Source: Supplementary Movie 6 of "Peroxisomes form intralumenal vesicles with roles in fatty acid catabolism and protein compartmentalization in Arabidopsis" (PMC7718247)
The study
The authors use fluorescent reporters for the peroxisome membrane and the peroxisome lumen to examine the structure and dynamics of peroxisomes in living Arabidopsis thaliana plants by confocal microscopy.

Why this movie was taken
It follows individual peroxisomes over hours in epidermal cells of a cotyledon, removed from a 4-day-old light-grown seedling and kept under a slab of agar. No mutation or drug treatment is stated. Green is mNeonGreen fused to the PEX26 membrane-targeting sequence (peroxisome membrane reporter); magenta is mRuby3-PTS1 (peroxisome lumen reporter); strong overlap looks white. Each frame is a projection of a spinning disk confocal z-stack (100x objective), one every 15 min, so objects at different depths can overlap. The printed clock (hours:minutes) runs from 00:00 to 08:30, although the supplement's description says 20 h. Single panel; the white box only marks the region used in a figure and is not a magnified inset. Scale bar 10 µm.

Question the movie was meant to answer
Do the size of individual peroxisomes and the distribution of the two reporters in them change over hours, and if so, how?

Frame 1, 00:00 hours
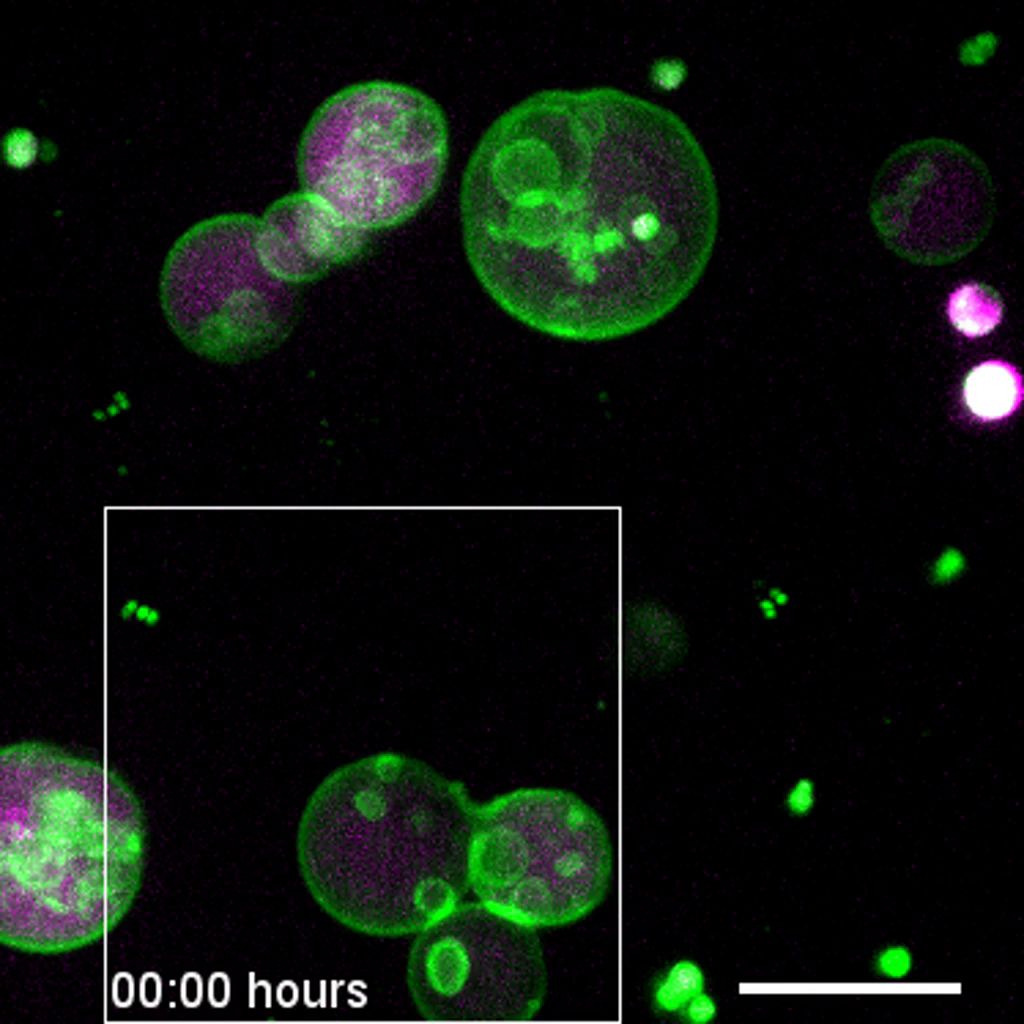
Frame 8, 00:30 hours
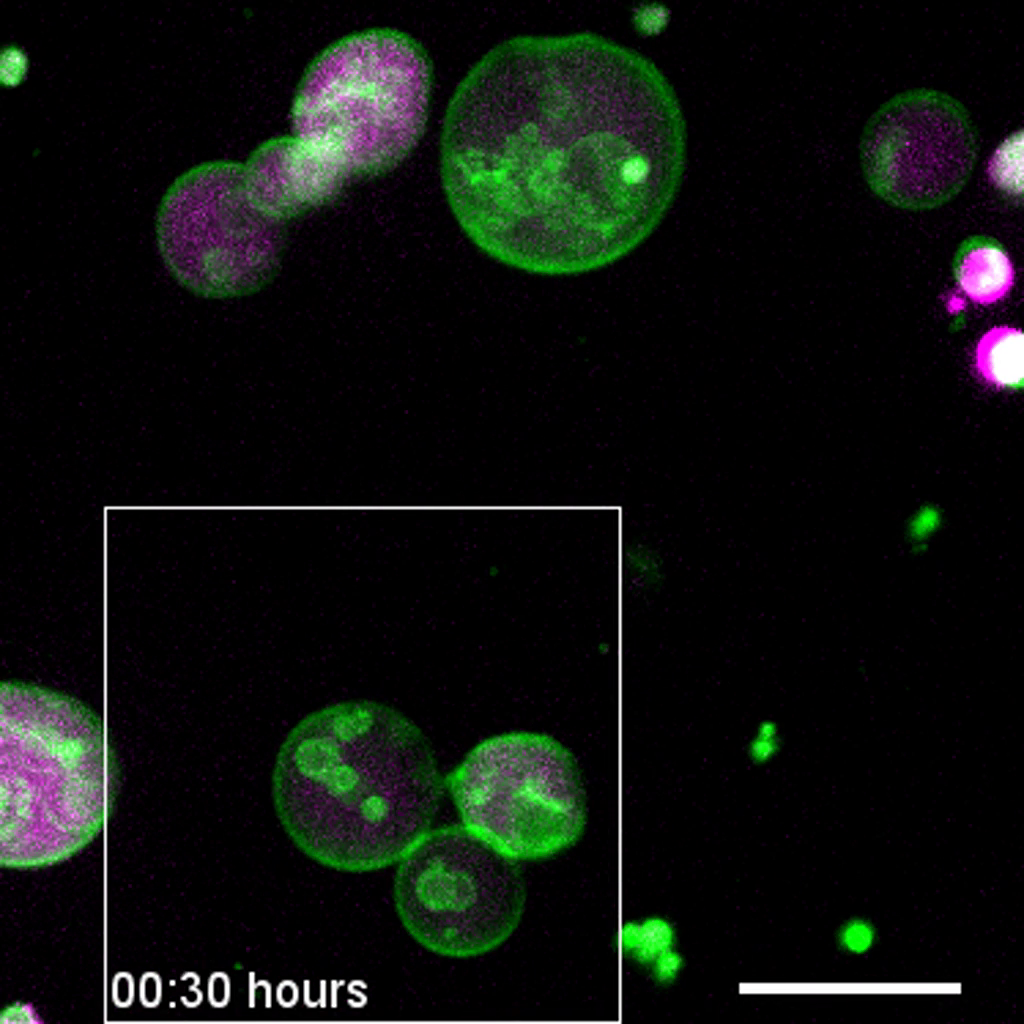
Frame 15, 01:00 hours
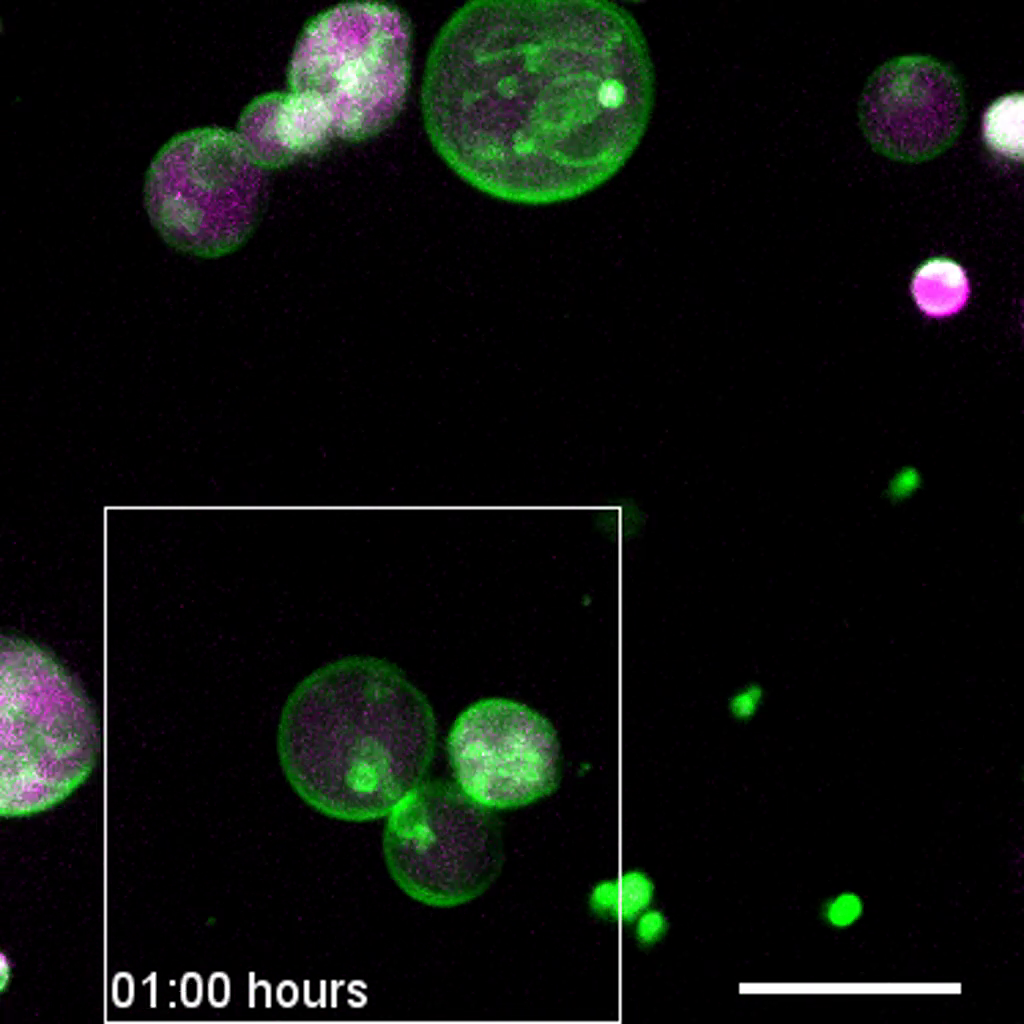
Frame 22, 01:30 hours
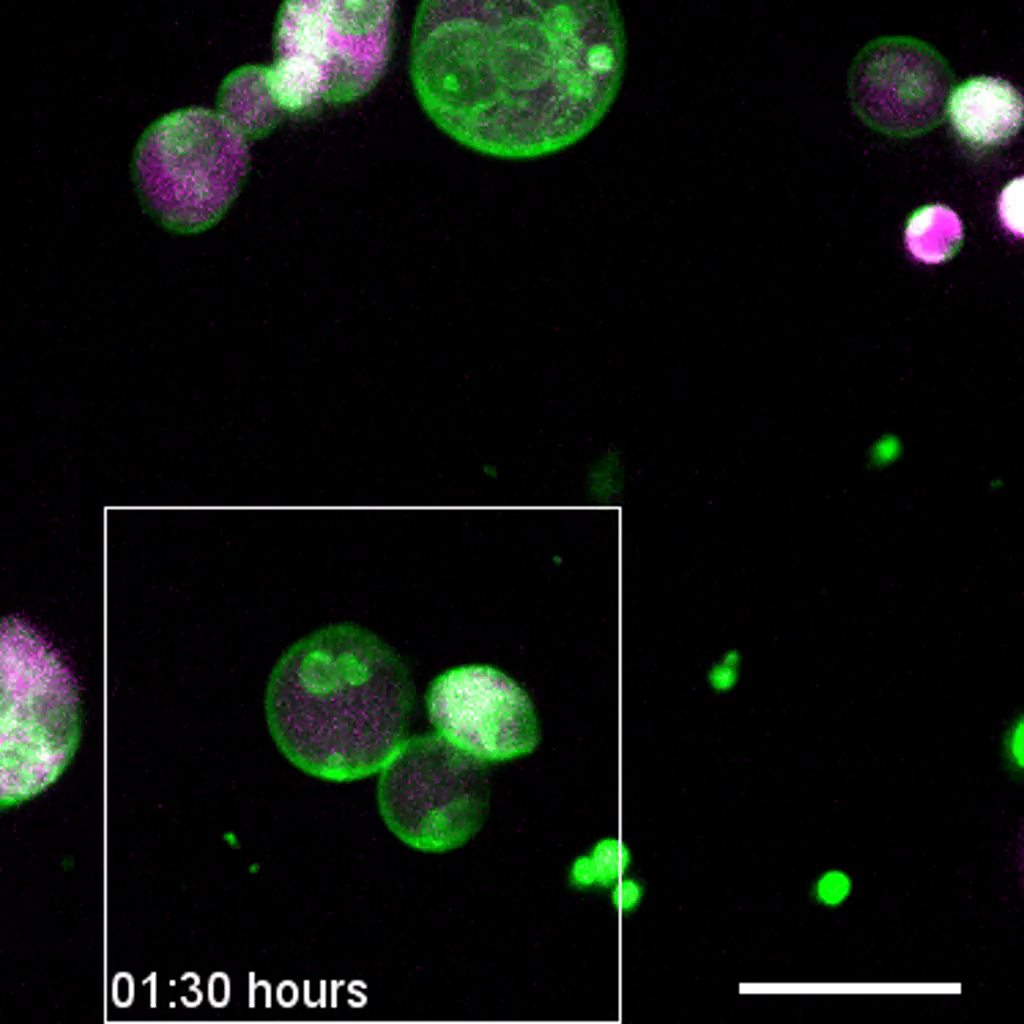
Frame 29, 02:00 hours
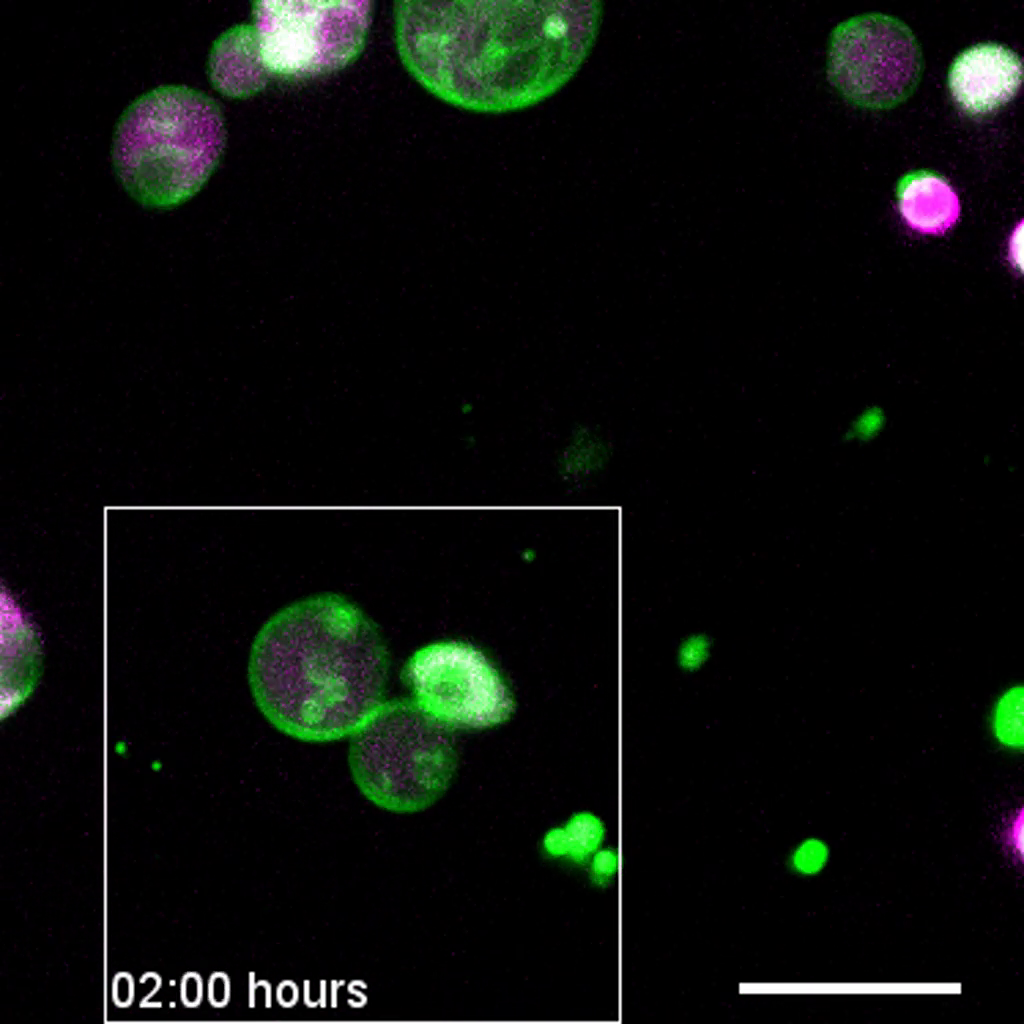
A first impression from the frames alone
Large peroxisomes condense: they lose most of their volume while both reporters are kept. Frames: the left member narrows from about 8 to 3.2 µm. To 04:15 the trio's projected area more than halves while summed membrane signal stays within about a tenth and summed lumenal signal rises by about half; no detached piece is visible. Inference: fluid and small solutes leave while protein and membrane stay, and outer membrane must fold in or be packed as internal vesicles. This differs from division, autophagy or degradation as a way to make peroxisomes smaller. Later sums are unreadable because signal saturates, and bleaching or depth could distort them.

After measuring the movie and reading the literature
Shrinking peroxisomes keep their markers, in one movie
In one movie of a plant seedling, three touching large peroxisomes lose about 70% of their combined volume in under four hours while their total membrane label hardly changes and their internal label does not fall, but in the paper's only other hours-long movie the labels fade in nearly every shrinking peroxisome, and it cannot be settled whether that is real loss or imaging.

Reporter retention was not confirmed in the only other hours-long movie, and the mechanism could not be tested. What can be said is about four peroxisomes in Movie 6.

There the first reader's observation holds. Fitted circles take the trio's combined volume from 459 µm³ at 00:30 to 130 µm³ at 04:15, while summed membrane signal goes from 3855 to 3897 and summed lumenal signal from 1546 to 2006. Counting the trio and a separate shrinking peroxisome, 4 of 4 end with no less red and 3 of 4 with no less green; the right member loses 14% of green, with 42% of its area saturated. The left lumen has the dome profile of a sum through depth and its content stays within about 15% to 03:00. Green saturation covers 22% of the trio at 04:15 and 41% at 05:00, so later green sums are lower limits.

Several results go against the interpretation. A clump that does not shrink also gains red, 68 to 142 by 04:15, so extra red is no sign of condensation. In Movie 7, 1 of 46 shrinkers keeps its raw signal in each channel. Stable peroxisomes fade too (5.5% green and 7.6% red per hour, n=55), but shrinkers fade faster (9.8% and 11.3%). After correction 21 of 46 for green and 24 of 46 for red lie nearer to retention than to area loss, and the signal-on-size slopes, 1.27 and 1.10, exclude zero. A fixed-threshold mask gave steeper slopes, 2.5 and 2.1, partly because it couples size to brightness. Movie 7 therefore neither shows retention nor excludes it.

For the Movie 6 objects the best reading is net loss of lumenal fluid, with most reporter kept and surface membrane moved inside. Inward budding alone cannot reduce lumenal volume, so fluid must leave; this is inference. Loss balanced by new import, or an imaging effect, remain possible.

The paper already reports the main biology. Fig. 2a shows this trio, Fig. 2c plots falling diameters, and the text infers that vesicles come from the outer membrane. A referee suggested the same membrane compacted into less space, which the authors could not quantify; they mention dilute lumens in large peroxisomes. Fig. 1m shows vesicles in atg7-4, but not over time. The searches showed no signal sums of this kind. What is left as new is a measurement on four objects in one clipped movie. Raw unsaturated stacks would settle it.

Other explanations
1. Reporter is partly lost as peroxisomes shrink (degradation, recycling, small carriers), offset in Movie 6 by new synthesis or import. For: both Movie 7 slopes exclude zero; red rises in the non-shrinking clump; constitutive promoters. Against: steady trio green needs a chance balance. About 0.2.
2. Imaging effect in Movie 6: depth, clipped 8-bit display, unlinear scaling, part-stack projection ('part or all'). For: unsteady members, clump red rise. Against: dome profile and brightening centre. About 0.25.
3. Movie 7 misleads instead: bleaching, focus drift, clipping of dim objects, threshold coupling. For: field red mean falls from 21 to 7.6; stable peroxisomes also fade, 5.5% and 7.6%/h (n=55) or 6.9% and 8.9%/h in the 20 nearly unsaturated; the slope halves when the mask is removed. Against: shrinkers still fade faster, 9.8% and 11.3%/h (n=46); centre red rises in only 10 of 46 raw, 23 of 46 corrected, although retention predicts a rise. Cannot be excluded.
4. Division or autophagy: no detached piece seen at 15 min sampling; faster events could be missed. Vesicles persist in atg7-4 (Fig. 1m), but that is a single time point, so shrinkage was not tested there.

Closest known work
PMC7718247 (source, opened) is the nearest: same trio, same shrinkage and packing, same inference on membrane origin. Left as new: only the signal sums in Movie 6 and the remark that fluid must leave.
PMC4738463 (opened, passages): giant peroxisomes up to 10 µm in moss pex11 mutants; unusual size shared, no passage found on shrinkage with retained content.
Rinaldi et al., Genetics 2016 (not read): the source cites it for peroxisomes enlarging then becoming small in seedlings; the id I tried was not in the open collection.
PMC3986517 (seen in search, not opened): autophagy of seedling peroxisomes.
Searches at checks showed no paper measuring reporter conservation during peroxisome shrinkage.

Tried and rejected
First segmentation failed because the drawn box joined objects; box lines were interpolated away. A local background patch was crossed by another object, so a fixed background was used. Simulation: under a thin-section maximum projection, conserved lumen would itself rise in sum as size falls and conserved membrane would dip about 20%; the dome profile speaks against this but the projection type is unstated. Movie 7 tracking gave 14, 57, then 119 tracks after drift correction. My earlier reading that Movie 7 signal falls 'roughly with area' came from a fixed-threshold mask; repeating it without the mask halved the slope, so I withdraw that wording. The upper-left object is merged with neighbours before 02:00 and at 02:45 and was not used then.

